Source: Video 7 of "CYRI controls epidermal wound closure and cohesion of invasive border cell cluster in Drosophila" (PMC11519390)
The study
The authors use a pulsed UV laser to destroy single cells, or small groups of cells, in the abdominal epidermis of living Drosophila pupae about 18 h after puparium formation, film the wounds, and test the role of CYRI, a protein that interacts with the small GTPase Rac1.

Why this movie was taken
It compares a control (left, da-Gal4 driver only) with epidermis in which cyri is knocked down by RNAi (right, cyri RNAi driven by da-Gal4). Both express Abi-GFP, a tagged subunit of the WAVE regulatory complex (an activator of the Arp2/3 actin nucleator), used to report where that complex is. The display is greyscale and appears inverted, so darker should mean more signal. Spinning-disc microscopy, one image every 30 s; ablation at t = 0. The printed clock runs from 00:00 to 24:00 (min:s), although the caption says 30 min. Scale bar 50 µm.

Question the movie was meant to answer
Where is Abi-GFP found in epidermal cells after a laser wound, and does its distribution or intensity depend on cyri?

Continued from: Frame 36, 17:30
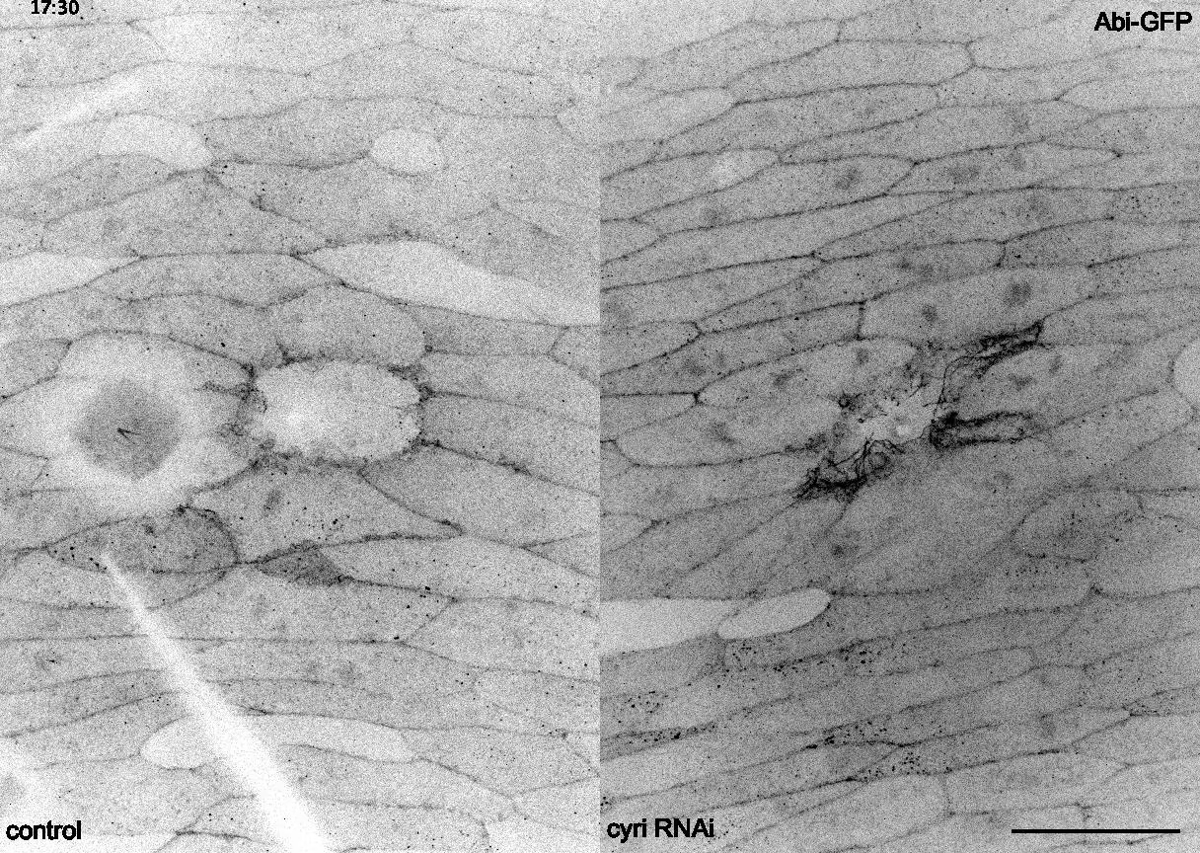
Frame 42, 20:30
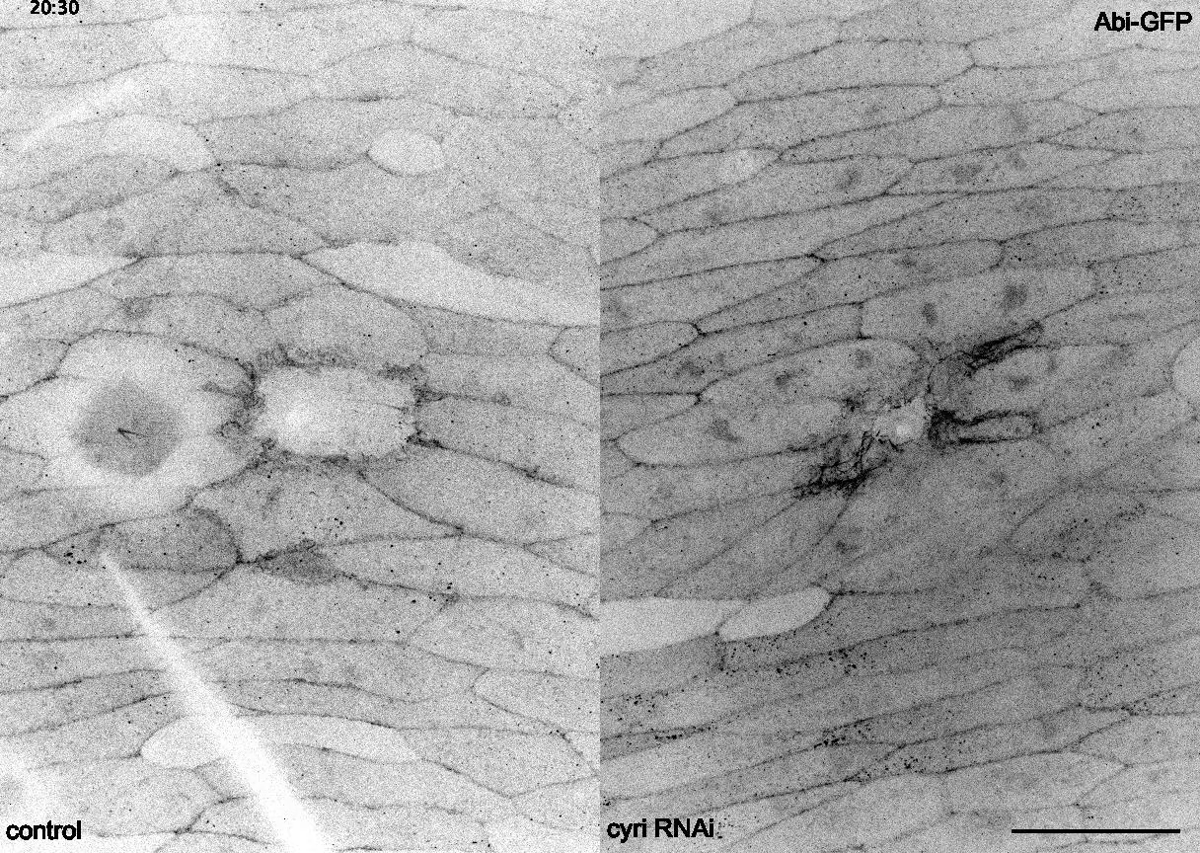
The cyri RNAi neighbours have nearly covered their wound, leaving one small, roughly round opening about 10-15 µm across, centred on the laser hit. Abi-GFP stays dense well behind it: the tangle loosens into a meshwork, and the paired fringed bands form a narrow loop closed at its outer end. The strip inside the loop has been grey since the first minutes, so it is probably a cell end whose two long borders became ruffled or folded and drew in WAVE complex, rather than a wound arm that later filled. This persistence fits poor Rac1-WAVE shutdown without CYRI. Slight thinning of the bands cannot be read as shutdown, because distant junctions soften too.

The control neighbours again ruffle strongly. Their rim breaks back into beads and loops and, along one side, widens into a band several micrometres deep, so the smoothing I linked to tension at 17:30 was temporary. The gap loses about a tenth of its area but stays wide open. Control WAVE complex thus also spreads back from the edge, but remains a more local rim.

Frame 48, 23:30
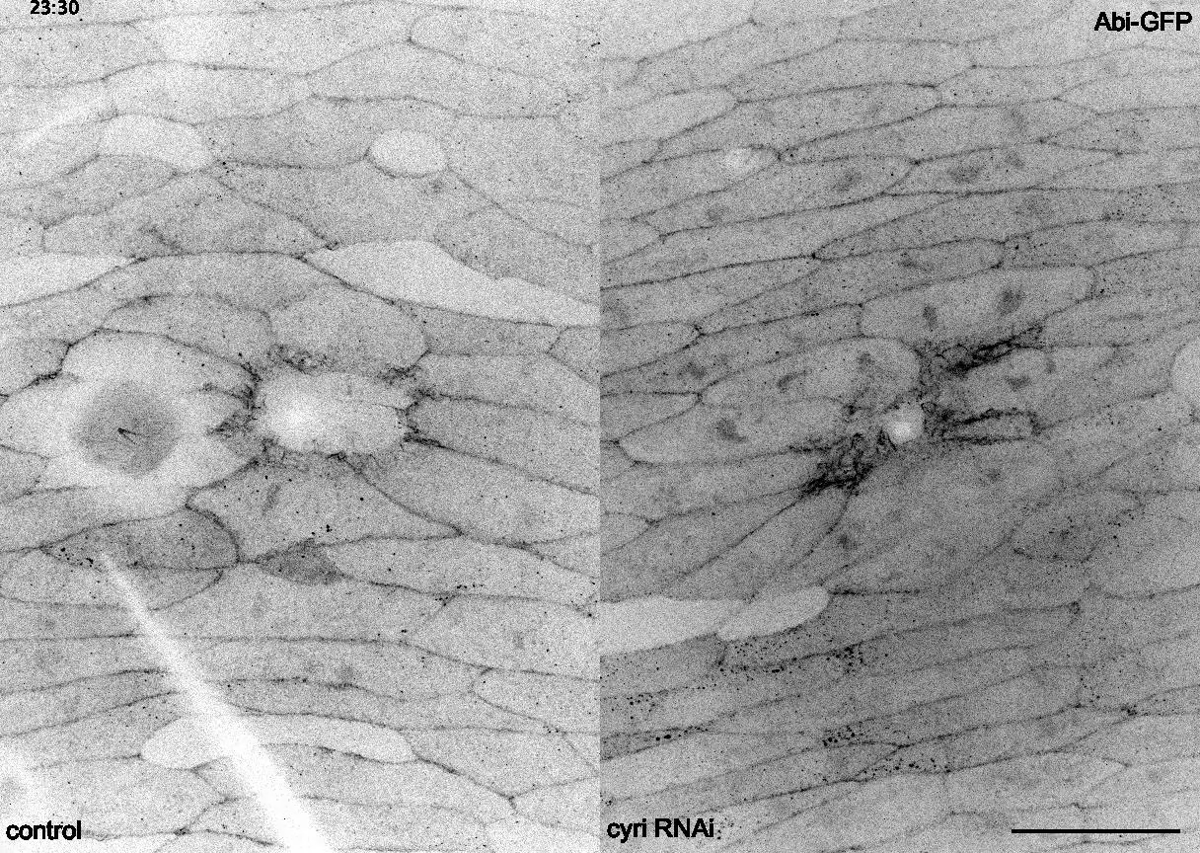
The cyri RNAi neighbours have all but finished covering their wound, yet they still hold WAVE complex in the territory they closed. The last opening loses its irregular edges and becomes a smooth, pale disc about 10 µm across. The disc lies on the original laser hit and is now paler than the open gap ever was, and a similar patch has been growing paler inside the control gap, so it is probably a mark left by the laser as much as open wound. Around it, Abi-GFP spreads into a net of short strands. The meshwork condenses again and the straight bands grow more branched, so these membranes are still being remodelled, as continued Arp2/3 activity would predict; they are not simply inert folds.

The control neighbours keep ruffling too, but their rim becomes uneven. It breaks into fragments along the long sides, while spiky clumps strengthen at the two ends, where several cell-cell borders meet the wound. The gap loses about a sixth of its area and is now little more than a third of its size at 01:00.

Near the movie's end, CYRI loss thus goes with earlier, more extensive WAVE accumulation and fuller coverage. The cyri RNAi wound began smaller, but its edge also moved nearly twice as fast. One wound each cannot prove faster closure.

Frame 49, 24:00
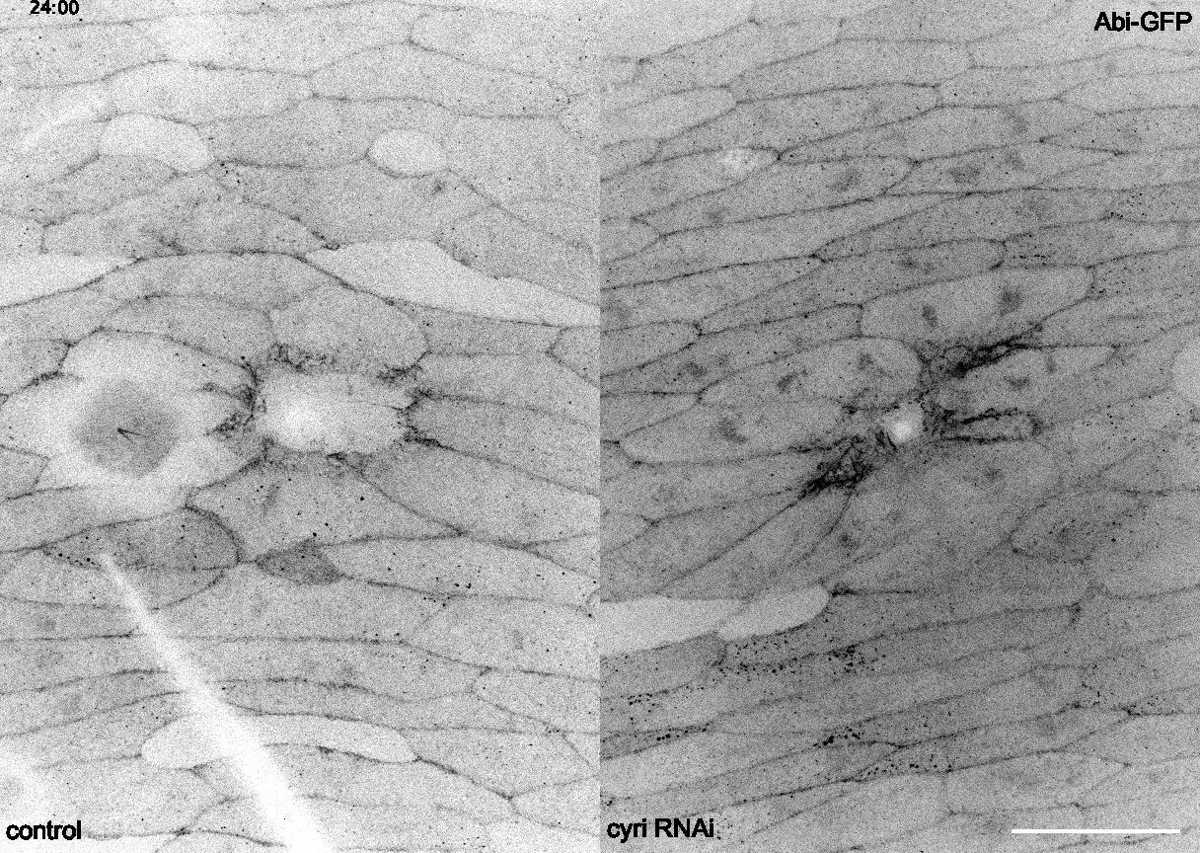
Neither sheet changes its overall state in these last 30 s. The control neighbours rearrange the small Abi-GFP loops and spikes along their rim without visibly narrowing the gap, so the WAVE-rich membrane changes shape within tens of seconds, as active ruffles would. The cyri RNAi neighbours keep their dense meshwork and branched bands around the same small pale disc, which neither closes nor clearly shrinks. That stability fits the disc being largely a laser mark, but a last unsealed opening remains possible.

The movie ends with WAVE complex still concentrated in both genotypes, so it shows no shutdown in either. Abi-GFP gathers at wound-facing membranes and the borders meeting them; with cyri knocked down it builds up earlier and reaches further back, while the peak signal ends up similar. CYRI therefore probably restrains how readily Rac1-WAVE activity builds up around a wound. Slower removal remains open, because neither genotype clears the signal here, and a membrane marker would be needed to separate recruitment from crowded membrane.

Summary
Epidermal cells close a gap by extending and pulling their wound-facing membranes inward. Rac1 recruits the WAVE complex, which activates Arp2/3 there. At 00:00 Abi-GFP lies along junctions, in cytoplasm and in puncta, and the killed cells lose it within about a minute.

Control neighbours begin a wavy Abi-GFP line by 03:00 and a beaded rim by 05:30. One side advances as a thin front by 07:30, then the rim thickens strongly from 09:30 to 14:30 and keeps rearranging as loops and clumps to 24:00. The gap shrinks steadily, from about 2,000 µm² at 01:00 to 1,760 at 05:30 and 720 at 24:00, but stays open.

The cyri RNAi neighbours concentrate Abi-GFP earlier, at borders meeting the wound (03:00-05:30), then build dense fringed bands (08:30-11:30). Several borders between cells near the wound disappear from about 06:00, probably by cell fusion. The gap falls from about 1,400 µm² to a small opening by 20:30, leaving a pale disc on the laser hit. A meshwork and looped bands remain at 24:00. Neither genotype shows WAVE shutdown.

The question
The movie shows clearly where Abi-GFP goes. In both genotypes it gathers at wound-facing membranes and at borders meeting the wound, seen as the control rim at 05:30 and the cyri RNAi bands at 11:30.

It answers the dependence on cyri only partly. Strong Abi-GFP near the wound builds up several minutes earlier in cyri RNAi (05:30) and reaches further from the edge (11:30, 24:00), without matching darkening of distant junctions. From 14:30 peak signal against the surroundings is similar in the two sheets. That supports CYRI restraining WAVE build-up more than it shows a higher final level. However, baseline signal already differs at 00:00, display scaling may differ, membrane crowds as this wound narrows, and there is one wound of each type. The cyri RNAi edge moved at about 0.9 µm per minute against 0.5 in the control. A companion movie with another reporter (MBT-GFP) points the same way, its cyri RNAi gap nearly covered while its control gap stays open. Faster recruitment or closure still needs replicates, matched wounds and a membrane marker.

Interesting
1. Probable cell fusion. Beside the cyri RNAi wound, one border sharp at 03:00 is gone by about 08:00, and two more fade by 11:30-14:30, while intact borders nearby stay sharp. Cells on either side of one reach the same grey level, and the merged territory has a rounded outline and several patches that may be nuclei. Larval and pupal notum wounds form syncytia, and in the notum fusion speeds closure (PMC479041, PMC13597085), so fusion could help this wound close. Similar losses were not evident among the control's immediate neighbours. Confidence is moderate to high for border loss, moderate for fusion, and low for a link to CYRI. Test with nuclear markers, single-cell cytoplasmic labels and replicate wounds.

2. Temporary junctional loss. Control cytoplasm darkens from 02:00, first beside the wound and then further out, while nearby junctions fade; they return by 11:30. Puncta in one affected cell stay sharp, so Abi leaving junctions during a spreading wound signal is more likely than a simple focal shift, though a travelling dimple remains possible. The cyri RNAi sheet shows only a weak, local version. Test with z-stacks, an independent junction marker and a calcium reporter.

3. Paired bands. Two borders 7-8 µm apart beside the cyri RNAi wound (03:00) thicken into fringed bands (11:30) and a closed loop (20:30), around a strip of cytoplasm that never cleared. They probably outline the end of a surviving cell, or a resealed end of a hit one, whose borders ruffle or fold. Confidence is high for the structure, low for its cause. Test with mosaic membrane labelling, and Rac1 and F-actin reporters.

